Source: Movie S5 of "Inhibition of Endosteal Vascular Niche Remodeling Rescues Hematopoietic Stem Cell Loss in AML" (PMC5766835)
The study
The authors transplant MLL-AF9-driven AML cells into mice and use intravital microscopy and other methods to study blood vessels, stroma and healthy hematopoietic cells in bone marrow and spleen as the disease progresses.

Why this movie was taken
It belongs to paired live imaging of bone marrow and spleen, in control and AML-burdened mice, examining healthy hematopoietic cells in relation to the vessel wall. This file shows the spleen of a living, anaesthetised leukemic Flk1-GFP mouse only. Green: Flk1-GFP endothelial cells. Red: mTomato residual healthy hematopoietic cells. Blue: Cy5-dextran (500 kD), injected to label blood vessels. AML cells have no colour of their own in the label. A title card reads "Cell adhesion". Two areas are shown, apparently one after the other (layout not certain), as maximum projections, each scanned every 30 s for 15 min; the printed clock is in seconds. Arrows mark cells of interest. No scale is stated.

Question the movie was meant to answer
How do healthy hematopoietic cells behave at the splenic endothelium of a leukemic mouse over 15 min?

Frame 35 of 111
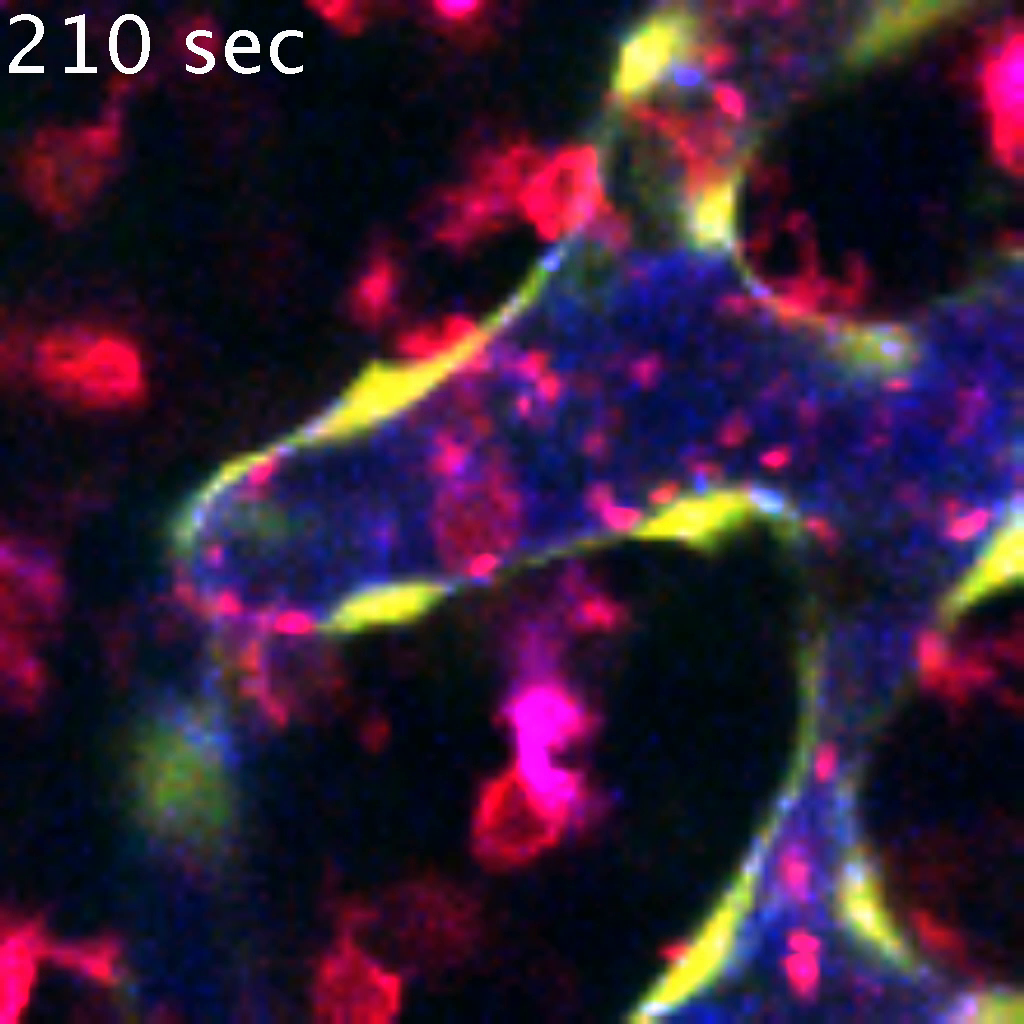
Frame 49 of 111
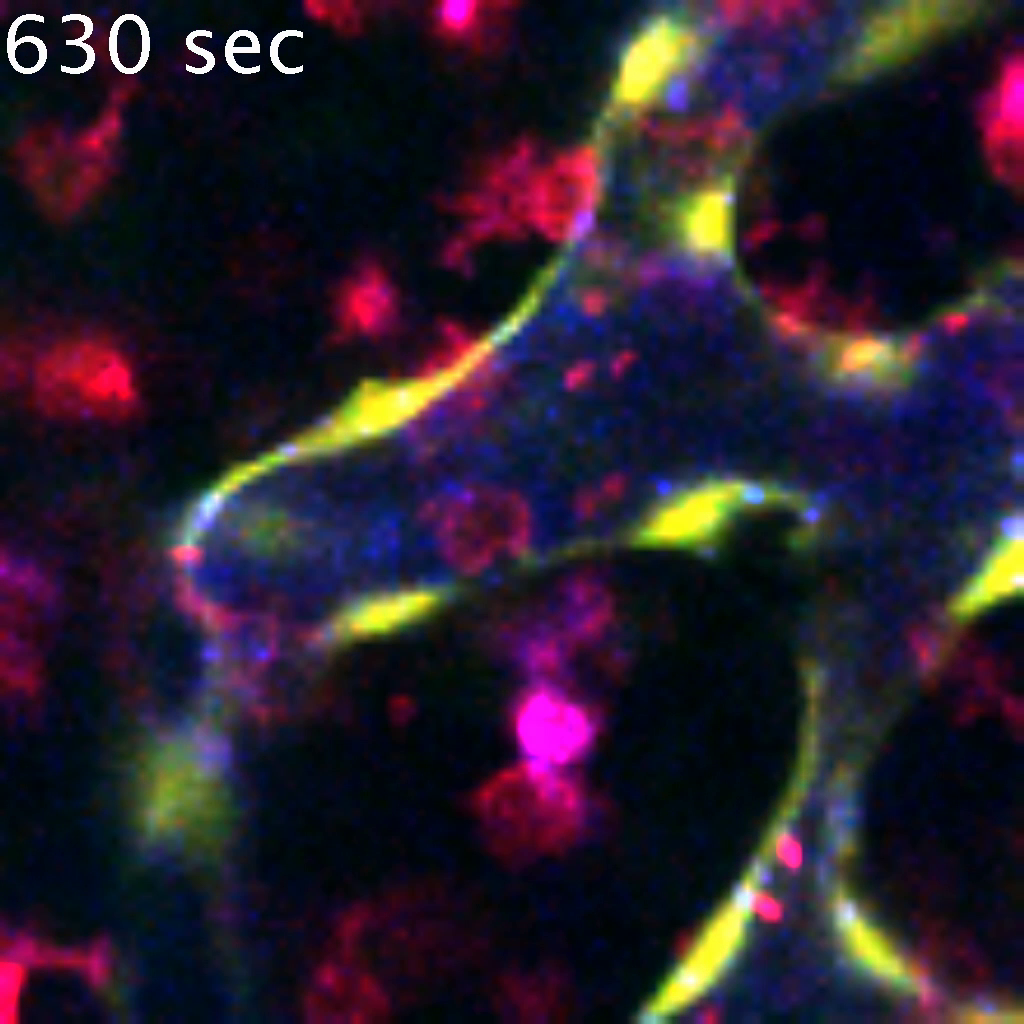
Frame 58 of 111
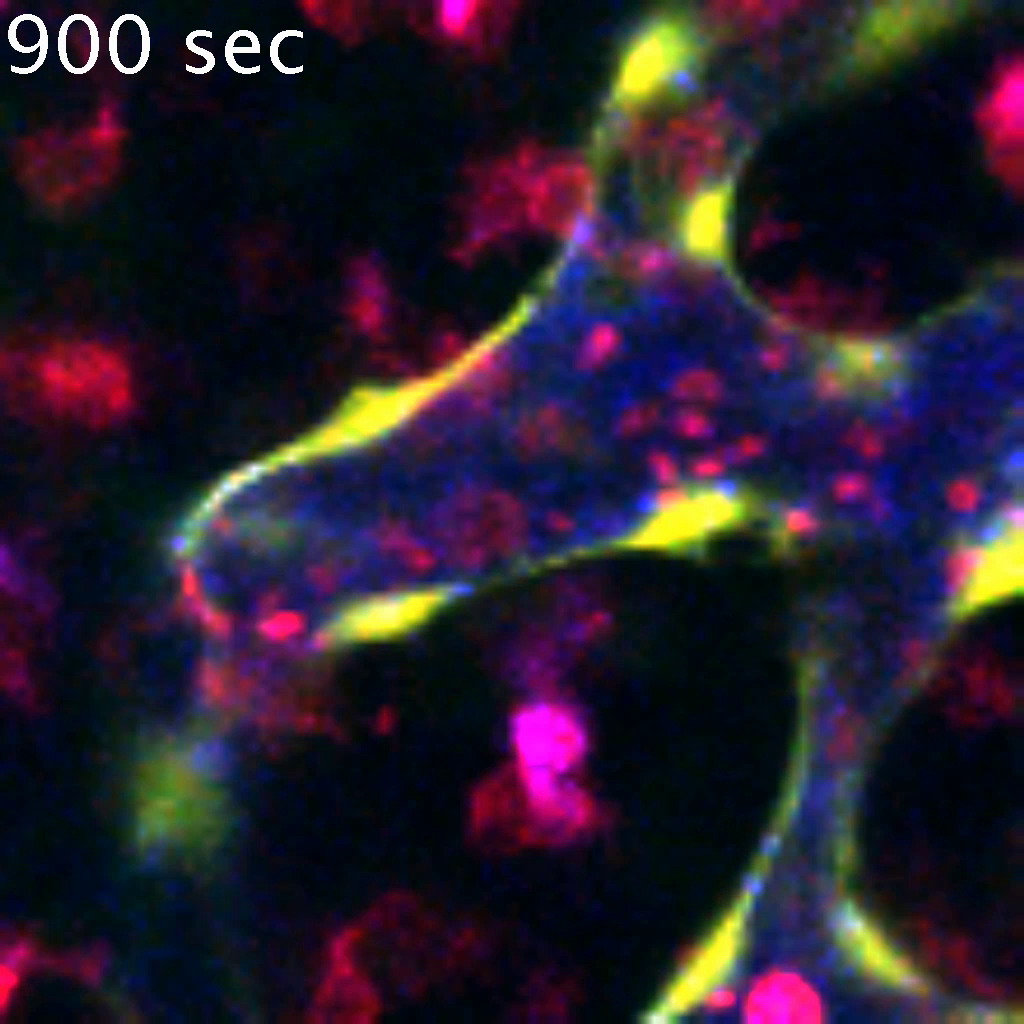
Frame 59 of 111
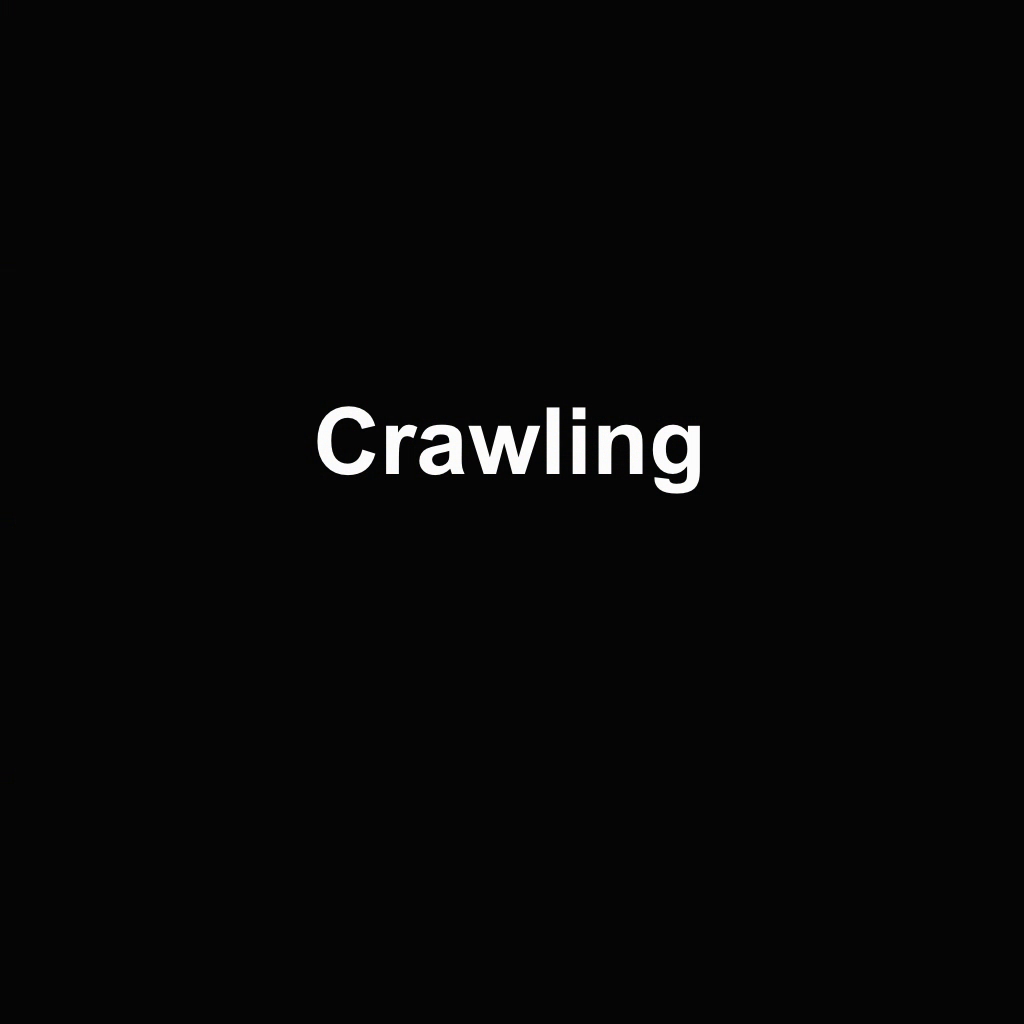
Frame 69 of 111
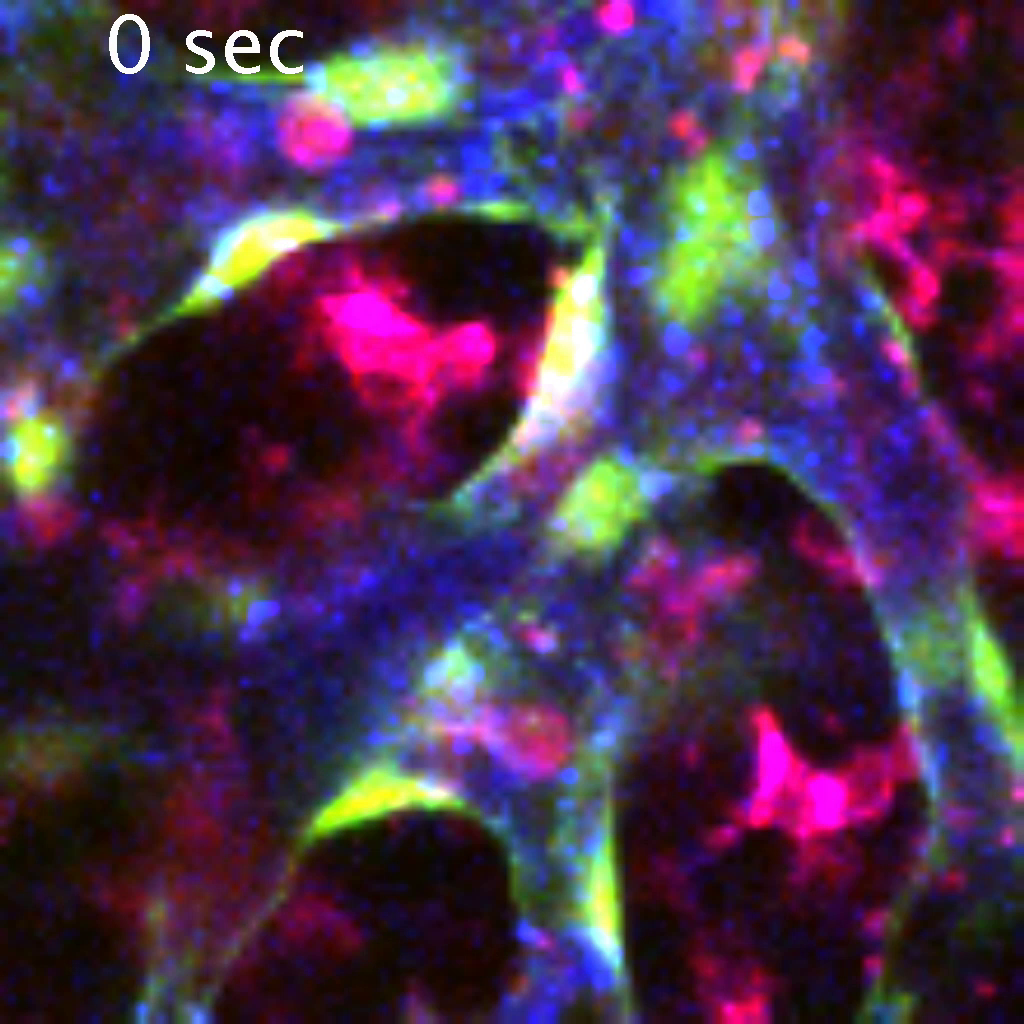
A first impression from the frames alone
Endothelium temporarily bows around a dark rounded pocket, possibly an unlabelled cell. Seen: Flk1-GFP forms a rounded hood into the lumen around a space without mTomato or dextran, clearest about 420-600 s, then flattens; a bright healthy cell sits at the corner at 690 s. The nearby wall does not balloon in the same way, which argues against a simple whole-field shift. Established: endothelium can dome around cells crossing it. Inference: an unlabelled AML cell may be pushing under or through the lining; an endothelial process or vacuole is also possible.

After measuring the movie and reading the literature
Spleen vessel wall briefly domes over dark pocket
At one spot in one leukemic mouse spleen, the vessel lining pushed into the bloodstream over a colourless pocket slightly wider than a blood cell and largely sank back within minutes, but the movie cannot tell whether the pocket held an unlabelled cell, only fluid, or tissue moving in depth.

What could not be tested comes first: this file has no AML label, no z-stack and no matching control, so the occupant and cause of this event are unknown, and it is one event in one mouse.

In the first area, one patch of spleen vessel lining changes shape while the compared walls hold still. Beneath a thick Flk1-GFP+ endothelial cell, where a branch leaves the main vessel, a small dark nick is present from the start. It swells from about 300 s, and between 420 and 570 s the lining forms a thin rounded hood projecting into the blood. It then subsides, leaving a small pocket. The lumen-side edge rises 35 px and the dark space grows about fivefold and returns. During the rise whole-field shift is below 2 px, and five other wall sites stay correlated at 0.93 or above. In a scan of 142 overlapping wall tiles, the five lowest all overlap the hood, though only two stand far apart. The observation is confirmed; a local movement in depth is not excluded.

The pocket lacks cell-level mTomato and dextran, so it is neither a healthy labelled cell nor filled with blood plasma; but all channels read slightly above deep tissue, perhaps haze from the wall. It is somewhat wider than most round cells in the field. It appears to continue into dark tissue, bounded by a faint arc. I infer that an unlabelled cell on the tissue side is the likeliest filler (about 0.45), an AML cell in particular about 0.25; Movie S7 shows AML cells as dark circles in spleen vessels. Against this, no cell outline, entry or exit is seen, the pocket has two lobes, and it grows from an existing nick. A fluid-filled pouch of the endothelial cell is a close rival (about 0.28). The bright cell at 690 s is there in one frame and is probably passing.

The text, legends and figure panels I viewed do not report it. Fig. 5H prints this field at 0, 300 and 840 s, skipping the hood, and the paper's counts include only mTomato+ cells. I saw no matching event in area 2 or in sampled frames of four other movies. With one control spleen vessel, any link to leukemia is untested.

Domes over neutrophils are known from inflamed muscle (PMC2250804); giant vacuoles are known from eye endothelium (PMC9944300, abstract only). What remains new is one timed rise and fall in spleen. Labelled AML cells and z-stacks in control and leukemic spleen would decide it.

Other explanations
1. Fluid-filled basal outpouching of the endothelial cell (giant-vacuole-like) or intracellular vacuole, about 0.28. For: empty-looking, fixed site, swells and collapses in about 7 min, faint strands across the opening. Against: the space appears to continue into tissue, and the floor reading (G 20-26) does not stand out from the pocket itself, so a closed vacuole is not shown; driving pressure unknown.
2. Active reshaping of the endothelial cell without an occupant, about 0.14. For: the body edge moves about 70 px and returns. Against: a rounded hood over nothing needs a filler such as fluid.
3. Local movement in depth seen through the maximum projection, about 0.11. For: projection only, late drift. Against: other walls unchanged in the same frames and growth over many frames.
4. Healthy mTomato+ cell inside, under 0.02: no cell-level red.
5. A cell from the lumen being enveloped: included under the unlabelled-cell reading as a minor form; none seen arriving. The dextran-poor notch beside the hood dates from 120 s.

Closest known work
PMC2250804 (Phillipson 2008), passages opened, nearest: endothelial domes cover adherent neutrophils in inflamed cremaster vessels (72% of adherent wild-type cells). Same: lining bulges over a cell-scale space. Differs: there labelled cells come from the lumen; here spleen, leukemia, no identified occupant, apparent opening to tissue. What is left as new is one time-resolved rise and fall in spleen.
PMC11196655 (Xia 2024), passages opened: transcellular neutrophil exit in omentum and cremaster; no dome text returned.
PMC4504024, opened by keyword: no match for dome, bulge or invagination.
PMC9944300 (giant vacuoles, Schlemm's canal), abstract opening only, not opened: colourless dynamic pouches toward a lumen; different organ.
PMC6446728 and PMC5598545 (AML intravital imaging), abstract openings only, not opened.

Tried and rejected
Whole-field drift or refocus. Splice or repeated frames (frame differences even). The 690 s bright cell as occupant. The lumen notch as the exiting cell (from 120 s). Second hood in area 2: a curved cell body at frames 74-84 encloses dextran-filled space, and a nick near (540, 240) persists; neither matches. Low area-2 tiles were viewed and are not hoods. Weak green as proof of AML. Checks failed on a script error and were rerun as 20.

